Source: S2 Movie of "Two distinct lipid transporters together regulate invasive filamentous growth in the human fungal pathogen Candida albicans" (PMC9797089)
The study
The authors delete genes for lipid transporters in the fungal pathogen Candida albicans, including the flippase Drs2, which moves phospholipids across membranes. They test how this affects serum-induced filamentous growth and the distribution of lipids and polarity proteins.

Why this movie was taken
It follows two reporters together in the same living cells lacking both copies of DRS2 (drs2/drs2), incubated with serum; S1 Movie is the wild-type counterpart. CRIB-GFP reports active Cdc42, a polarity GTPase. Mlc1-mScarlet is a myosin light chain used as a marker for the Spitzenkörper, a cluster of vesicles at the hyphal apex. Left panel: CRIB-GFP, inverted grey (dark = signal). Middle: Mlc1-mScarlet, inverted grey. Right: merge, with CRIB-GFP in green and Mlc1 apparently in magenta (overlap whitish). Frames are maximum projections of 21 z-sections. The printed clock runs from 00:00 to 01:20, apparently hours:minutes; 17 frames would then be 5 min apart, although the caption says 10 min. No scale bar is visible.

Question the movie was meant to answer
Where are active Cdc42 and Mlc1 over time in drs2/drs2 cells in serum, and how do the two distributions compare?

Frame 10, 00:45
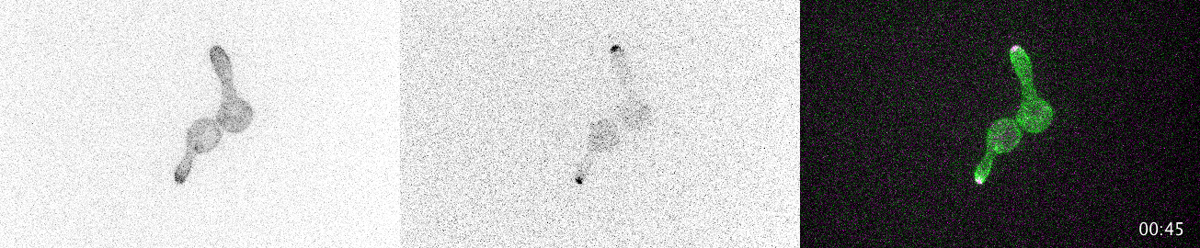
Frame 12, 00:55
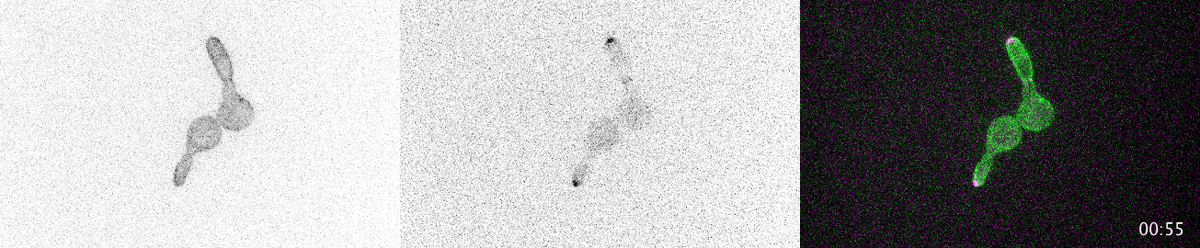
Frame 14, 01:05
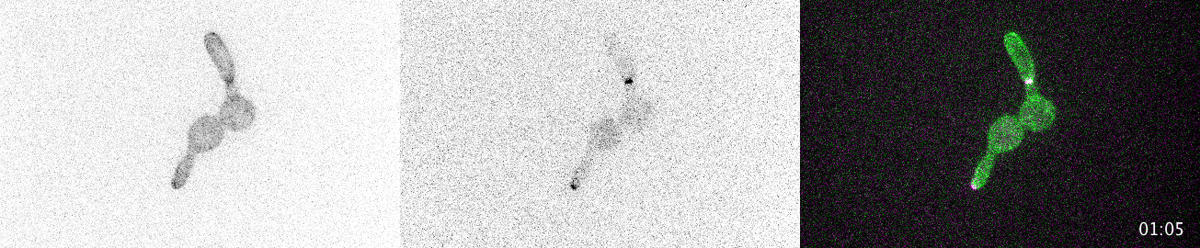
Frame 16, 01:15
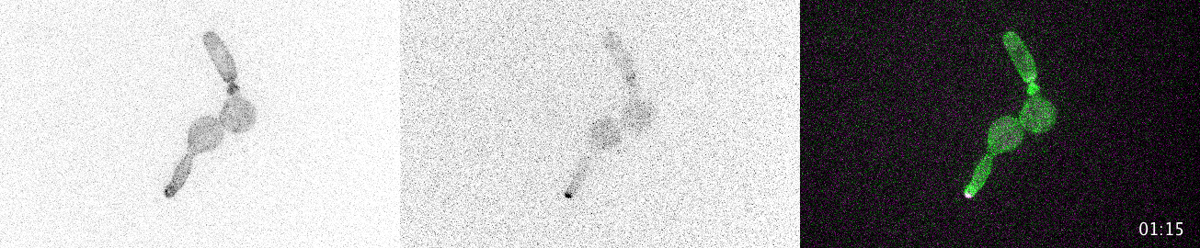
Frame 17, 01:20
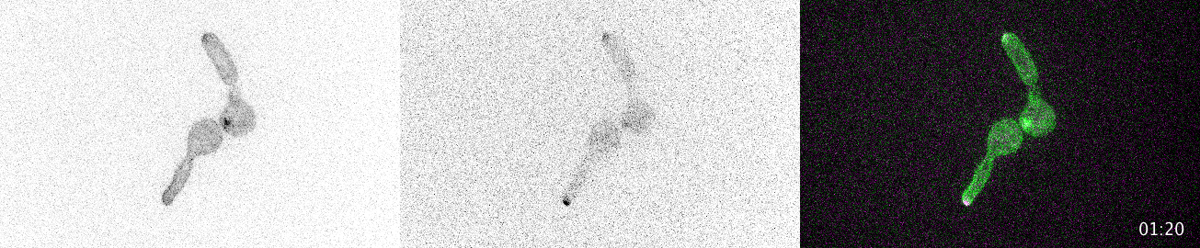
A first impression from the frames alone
Active Cdc42 accumulates at the division site mainly after Mlc1 ring closure, as two unequal patches with the stronger one on the mother side. Seen: Mlc1 forms two spots across the neck at frame 13 with little CRIB-GFP, then one bright spot at frame 14 as CRIB rises. By frame 15 Mlc1 is weaker while CRIB is strong, and by frame 16 CRIB occupies two patches either side of the waist, brighter in the mother-side stub. Both are gone by frame 17. Established: in budding yeast, Cdc42 activity is generally kept low during cytokinesis and GAPs exclude it from the old division site. Inference: without Drs2, Cdc42 may escape this restraint, or altered lipids on the new septal membrane may recruit it. The mother-side bias is not explained by a simple doubled membrane, which should be roughly symmetric. The wild-type counterpart, as described in the notes, has no such rise.

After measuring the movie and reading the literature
Polarity signal flares at a finished division site
In the one division seen in a fungal strain lacking the lipid transporter Drs2, the marker of active Cdc42, a polarity switch, gathered on both sides of the division site around and just after closure of the contractile ring, then vanished as a patch appeared elsewhere in the mother cell; whether loss of Drs2 causes this is untested.

This rests on one mutant division and one completed wild-type division. The tests that would show a Drs2 effect (more divisions, complemented cells, a neutral membrane marker, GAP or lipid markers at the septum) are absent from these files, so cause and mechanism are untested.

When a yeast-like cell divides, its polarity machinery leaves the growing tip, goes to the division site, and must then choose where to grow next. The movie catches that switch in a Candida albicans filament lacking the flippase Drs2.

The core observation holds, 1 of 1. At 01:00 Mlc1 is bright across the neck while active Cdc42 (CRIB) is not raised. At 01:05 Mlc1 has closed to one spot and CRIB has doubled. At 01:10 Mlc1 is fading and CRIB peaks at about three times the mother-cell level, twice its own earlier neck level; by 01:20 it is back to baseline. Bleed-through, saturation and exposure change do not explain it. Two patches flank the waist, with leftover Mlc1 on the tube-side one.

Two corrections. The claimed mother-side strength is slight: equal or slightly tube-biased at frame 15, about 10% mother-biased at frame 16. And in the last frame a strong CRIB patch with some Mlc1 appears where the mother touches its sister, while the filament tip partly recovers. Whether a patch travels or a new one forms is unresolved.

In wild type, 0 of 1 ring shows a rise after closure: CRIB rises about 1.3-fold while Mlc1 is bright, then returns to tube level. Several measurements weaken the contrast. Relative to its dim mother body the wild-type ring reaches 2.4-2.6, near the mutant value; the wild-type mother later forms its own cortical CRIB patch; and mutant CRIB flickers at other cortical sites. The bright wild-type tip may also hold the reporter.

The first reader's premise of low Cdc42 activity at cytokinesis is too strong. In wild-type diploid budding yeast the reporter visits the division site in 15 of 15 movies, weakly, before the next pole; in gps1 mutants it accumulates at the neck after ring contraction. The order is known. What I did not find in print is a strong two-sided form in a Drs2-lacking filament.

The source paper does not report it. It uses this movie to say Cdc42 delocalises from the tip before Mlc1; Fig 4D shows no neck burst but cannot time division. Failure to restart apical growth fits diverted polarity, but an ordinary pseudohyphal-type cycle fits as well. The deciding test is many drs2, wild-type and complemented divisions with a neutral membrane marker at 1 min or faster.

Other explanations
1. Ordinary yeast/pseudohyphal-type division cycle, secondary to failed tip growth, not a direct Drs2 effect on Cdc42 (about 40%, overlaps the favoured description). For: the paper describes growth arrest and/or pseudohyphal growth after septin ring formation; wild-type budding yeast does this weakly; the wild-type mother here also repolarises. Against: signal is strong. Untested: no yeast-form or pseudohyphal control.
2. Direct loss of restraint on Cdc42 (GAP or Gps1-like), or altered septal lipid recruiting it (about 20%). For: rga1 and gps1 mutants retain reporter at the proximal pole or neck; PS, PI(4)P and sterol are altered in drs2. Against: clears within 5-10 min; no marker tested.
3. CRIB following membrane or vesicle amount (about 20%). For: no neutral membrane marker. Against: exceeds adjacent membrane, is gone at frame 17 while septal membranes should remain.
4. Reporter competition: a weak mutant tip frees CRIB for a neck signal that wild type also has (about 25%, not exclusive). For: wild-type tip stays bright (130-230). Against: mutant tip CRIB hardly fell (106 to 102) when neck CRIB first doubled.
5. Bleed-through, saturation or exposure jump: under 5%.
Mother-side mechanism: not needed; 0.89-1.10 at frame 15, 1.03-1.22 at frame 16 across methods.

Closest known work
Nearest: PMC3577668 (opened by passages): wild-type diploid S. cerevisiae, Cdc42-GTP at bud tip, then division site at cytokinesis, then next pole (15/15 movies), weak at the division site; in rga1 deletion it stays at the proximal pole in 26.3% of 19 movies. Same: sequence. Left as new: a strong two-sided signal in one C. albicans drs2/drs2 serum-induced filament.
PMC3582507 (opened by passages): Gic2-PBD-RFP accumulates at the neck after ring contraction in gps1 mutants; in wild type it concentrates next to the division site. Same: active Cdc42 at the neck after contraction. Differs: other species and gene; there rebudding occurs inside the old neck.
PMC4951512 (review, opened by passages): Cdc42 gathers at the neck at cytokinesis; septins inhibit its activity.
PMC9797089 (source, opened): tip events only.
PMC13232526 (opened by passages): GFP-Pef1 at C. albicans tips and septa, not Cdc42.
PMC7554666, PMC8546852, PMC3730058: seen in search, not opened.

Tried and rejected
Bleed-through (rejected: mutant frame 13; wild-type ring of 223 units with CRIB 38). Saturation and exposure jump (rejected). Marked mother-side bias (rejected: 0.89-1.10 at frame 15, about 1.1 at frame 16). Mother-patch relocation as a mutant-only event (rejected: wild-type mother also forms a cortical CRIB patch). Normalising wild type to its dim mother body gave 1.6-1.8 before the ring and 2.4-2.6 at it, near the mutant value; own baseline and tube were used instead, and this choice affects the size of the genotype difference. In frames 12-13 the mutant 'neck' CRIB maximum fell on a mother cortical spot, so CRIB at the Mlc1 peak was used there. A gain-3 view of the wild type was blank and unused. Waist detection by width was unstable, so the CRIB dip served as divider, a proxy. Nine literature searches, including one on flippases and Rga GAPs and two on C. albicans active Cdc42, found no matching report; the search covers titles and abstracts only.

